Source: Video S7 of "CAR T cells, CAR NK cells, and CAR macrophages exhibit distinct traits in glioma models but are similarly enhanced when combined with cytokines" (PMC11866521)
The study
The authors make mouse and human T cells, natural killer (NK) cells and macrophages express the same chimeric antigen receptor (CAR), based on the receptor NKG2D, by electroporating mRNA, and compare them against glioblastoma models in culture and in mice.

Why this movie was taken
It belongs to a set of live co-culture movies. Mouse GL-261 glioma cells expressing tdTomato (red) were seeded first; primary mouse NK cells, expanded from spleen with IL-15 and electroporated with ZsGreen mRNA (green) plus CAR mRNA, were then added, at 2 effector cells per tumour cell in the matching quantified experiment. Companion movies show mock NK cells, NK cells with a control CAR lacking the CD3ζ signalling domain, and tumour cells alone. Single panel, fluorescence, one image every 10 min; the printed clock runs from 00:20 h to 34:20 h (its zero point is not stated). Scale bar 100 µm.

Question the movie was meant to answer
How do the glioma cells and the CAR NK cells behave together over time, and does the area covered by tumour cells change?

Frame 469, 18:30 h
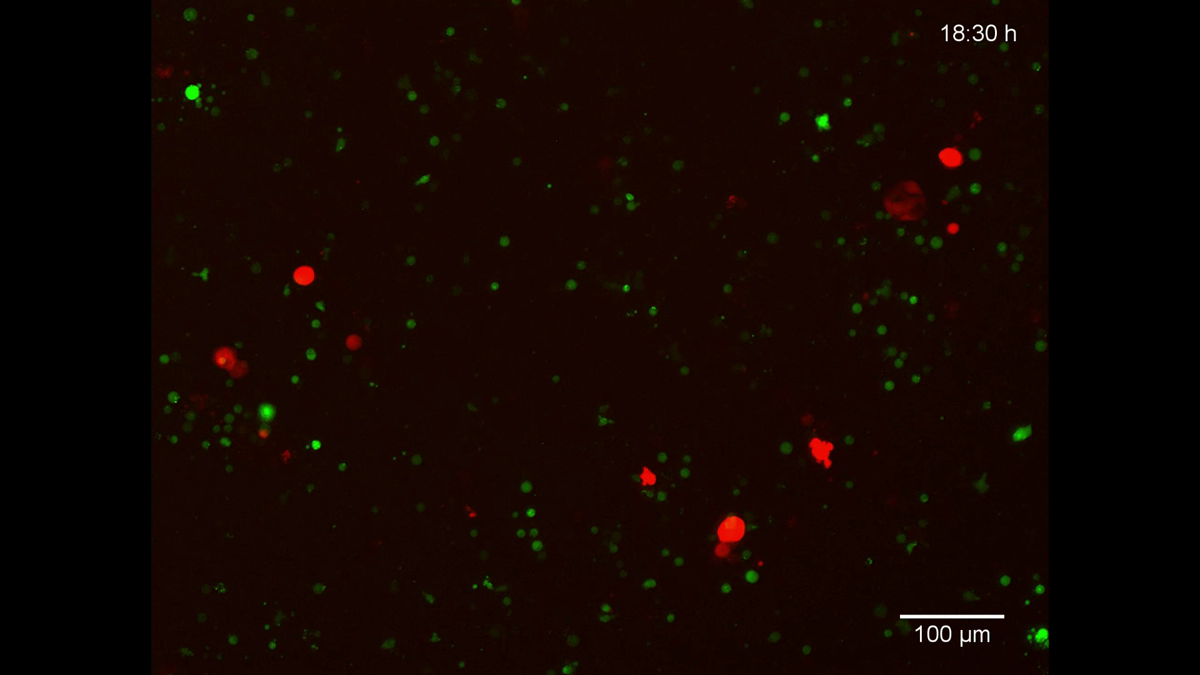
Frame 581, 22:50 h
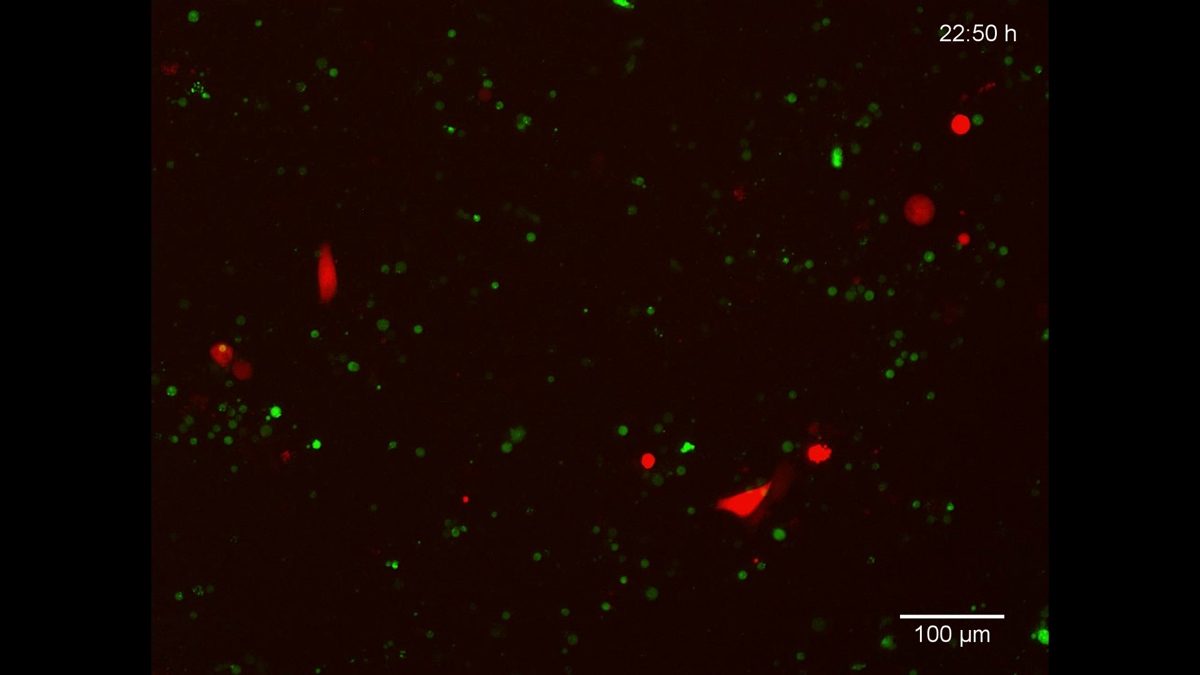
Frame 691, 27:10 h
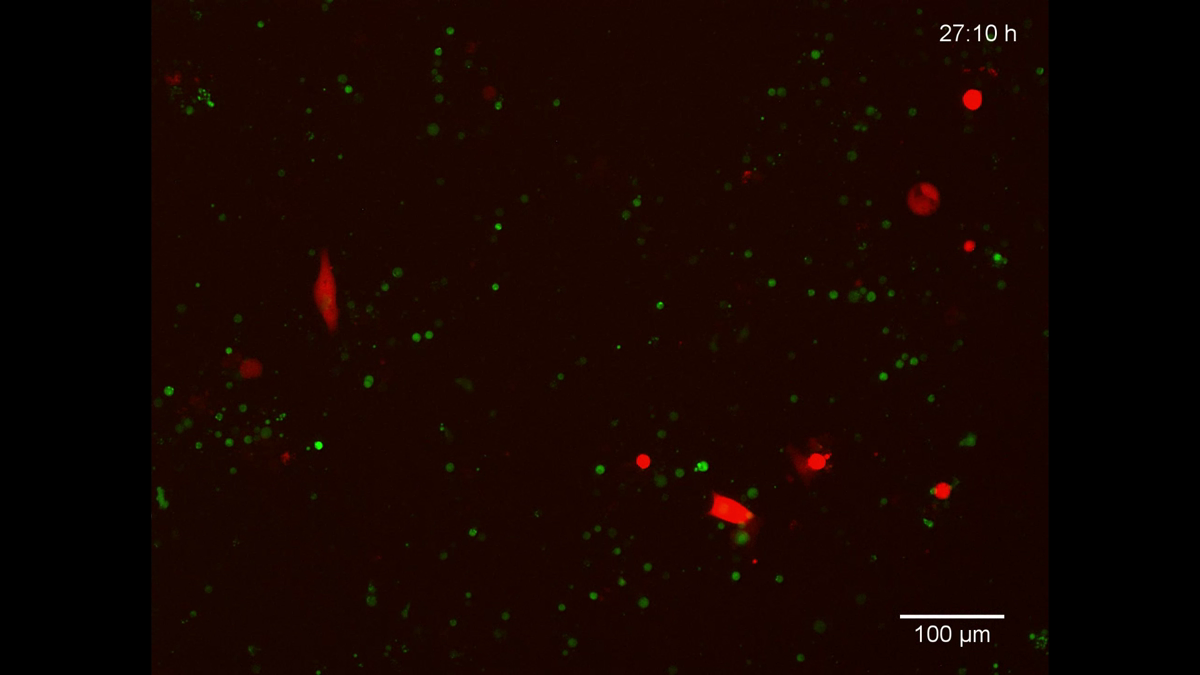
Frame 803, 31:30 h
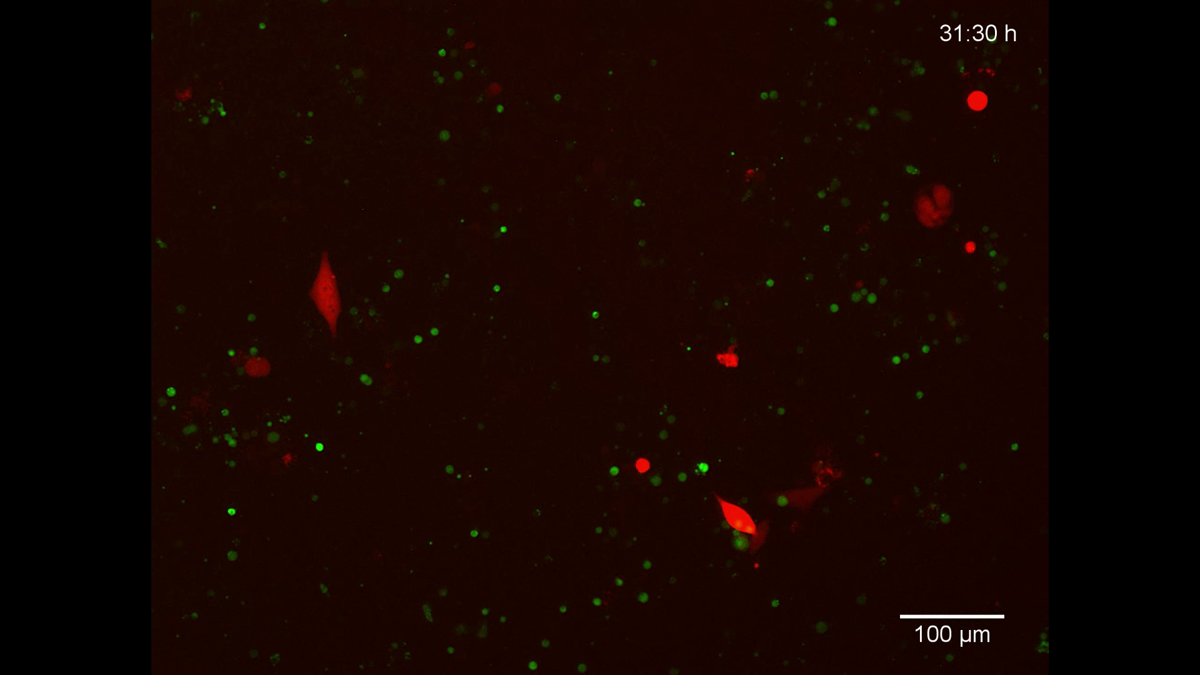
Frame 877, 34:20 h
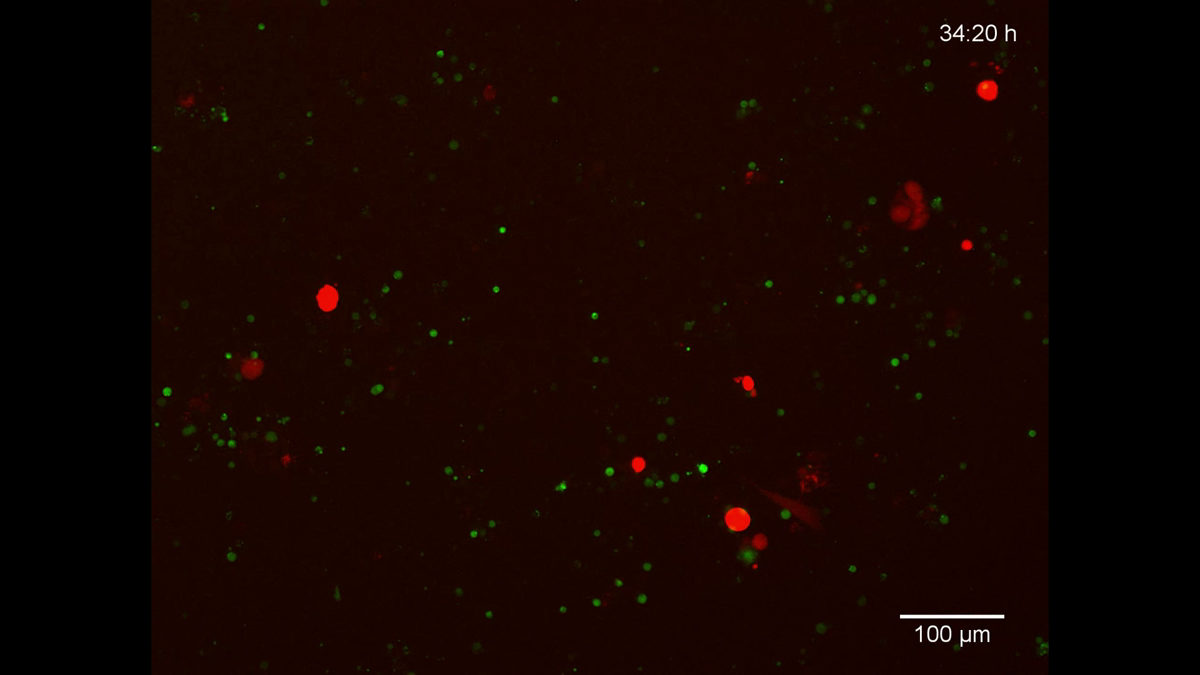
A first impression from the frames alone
Two distant survivors stay round for hours, re-spread together, then round together about 14 to 15 h later. Seen: the lower right sphere begins spreading by 18:50 h. The left-flank sphere divides at about 19:10 h and one product flattens from 20:00 h. Both stay attached, then the first is a sphere by 33:00 h and the second an ovoid by 33:50 h. Nothing visible links them. Inference: both may have left a common arrest near 19 h, once most NK cells had stopped moving, and reached the next mitosis after similar cycles. Long rounding would then be a state that outlasts the attack rather than a stage of dying. A shared disturbance to the culture, or coincidence between two cells, could also explain it. Neither cell is seen dividing at the end.

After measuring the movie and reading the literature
One drifting round glioma cell grew, then divided
In a well of glioma cells attacked by natural killer cells, one cell drifted as a ball for about 15 hours while enlarging and then divided; its apparent synchrony with a second survivor is most likely coincidence, though a shared late disturbance is not excluded.

The proposal was that two survivors left a common arrest near 19 h and reached a next mitosis together. This needs nuclear or cell-cycle reporters and replicate wells; neither exists here, so arrest, mitotic entry and cause are untested. Most of the events are real, but the shared state is not supported.

The left cell is a drifting sphere, already rounded in the first image, overlapped by NK cells at 03:20-03:30, and round until 19:00 (tracking gap bridged by eye). It enlarged from about 208 to 330 pixels in area, about a doubling in volume if spherical. This growth was marked in 1 of 3 large spheres measured: a tumour-only sphere shrank and another sphere here gained 14% in area. It split at 19:10; one daughter flattened at 20:00, and from 21:50 a single outline is seen. The final ovoid is larger than the mother, so the sisters may have re-merged, but stacking or loss of one is nearly as likely. Growth and division argue against arrest in this one cell.

The right cell elongated at 13:20-14:00, was irregular at 14:50-16:00, and spread at 18:40 with no visible division. A third cell spread at 14:20 and was blebbing by 17:50. Three spreading onsets thus span 14:20 to 20:00.

The last roundings are close, about 33:10 and 33:40, but differ: the right cell contracts over two hours, the left cell within one interval after narrowing. Evidence against coincidence is real. A CARΔ-movie cell rounds at 31:40-33:00, a dim body beside the right cell rounds too, and round-object counts rise at the end of all three movies counted, with four newly round objects in the tumour-only movie's last full bin against one or two before. These counts are small and new events are 0-1 in the NK movies; images did not shift. I put coincidence at 65% and a shared disturbance at 20%.

The tumour-only movie shows one sphere round from 11:00 to 28:20 that then elongated, and one division followed by a compact sister pair that spread about six hours later. Long rounding therefore does not require NK attack.

Figure 1H plots confluence to 24 h and the text reports near-complete eradication by 8 h; these survivors are not described. Cycling of detached cells with occasional binucleation on re-attachment is known (PMC3741384), as is recovery from sublethal hits (PMC8410835). What is left is one cell showing that roundness alone need not mean death.

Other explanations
1) Shared disturbance (medium, plate or stage) near 32-34 h: about 20%, raised on review. For: R, the dim body beside it, L and an S6 cell all round at 31:40-33:40; mean round-object counts end high: S7 1.3, 1.7, 2.0, 3.0; S6 1.0, 1.7, 1.7, 2.5, 2.7; S4 3.8, 3.2, 4.3, 7.0; and S4 has 4 newly round objects at 33:20-34:10 against 1-2 per hour in the five hours before. The last S7 and S4 values are a single image. Against: newly round objects in the last two bins are 0 and 1 in S7, 0 and 0 in S6; S4 counts reached 5-6.7 earlier; registration shift 0.6 px or less; a dim spindle near R stays spread.
2) Common arrest released near 19 h as NK cells stop: about 5%. For: green turnover falls from 0.9 to about 0.69 by 19-21 h and 0.45 late, a crude proxy also changed by fading. Against: L grew continuously to division; R elongated at 13-14 h; third cell at 14:20.
3) Both in one cell-cycle clock, rounding as mitotic entry: about 10%. L plausible; R slow and undivided after an hour; movie ends.
Separate side questions: display scaling making L's growth, about 10% (background red rises 1 to 28; one other sphere +14%; small bodies flat). L's daughters re-merged versus stacked or one lost: about 55/45 (final ovoid 424-449 px, mother 353-356 px; 1 cell, no nuclear label).

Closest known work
Nearest opened: PMC3741384 (passages): detached GD25 cells cycle while round, stall in cytokinesis, and on re-attachment mostly finish, about 19% binucleated. Same: cycling unattached, possible sister re-merging. Differs: not glioma, no immune cells. Left as new: only that one GL-261 cell did something like this in an NK-treated well.
PMC8410835 (passages): sublethal CTL hits with recovery and survival. Same: targets survive contact. Differs: CTL, 3D, reporters; no 15-h rounding or cycle timing.
PMC5541742 (passages): GL261 grows adherent in serum or as floating neurospheres; no single-cell timing.
PMC5735089 (abstract only): Dictyostelium without adhesion fails abscission; distant.
Seven searches found no closer report; titles and abstracts only.

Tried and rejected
Common arrest: rejected for L (growth to division), unlikely for R (earlier elongation). Frame shift or splice at 18-20 h and 32-34 h: shifts 0.6 px or less; large unreliable jumps occur only before 11 h, so early identity rests on eye. Population burst of rounding: my first report said none; corrected, since round counts rise at the end of all 3 movies and S4 shows 4 new in its last full bin. The detector also counts dead spheres and flicker, so it decides little. Automatic tracking of the S4 dividing cell jumped to a neighbour at 17:30; that timing rests on images. Red brightness not used: cells are display-saturated.

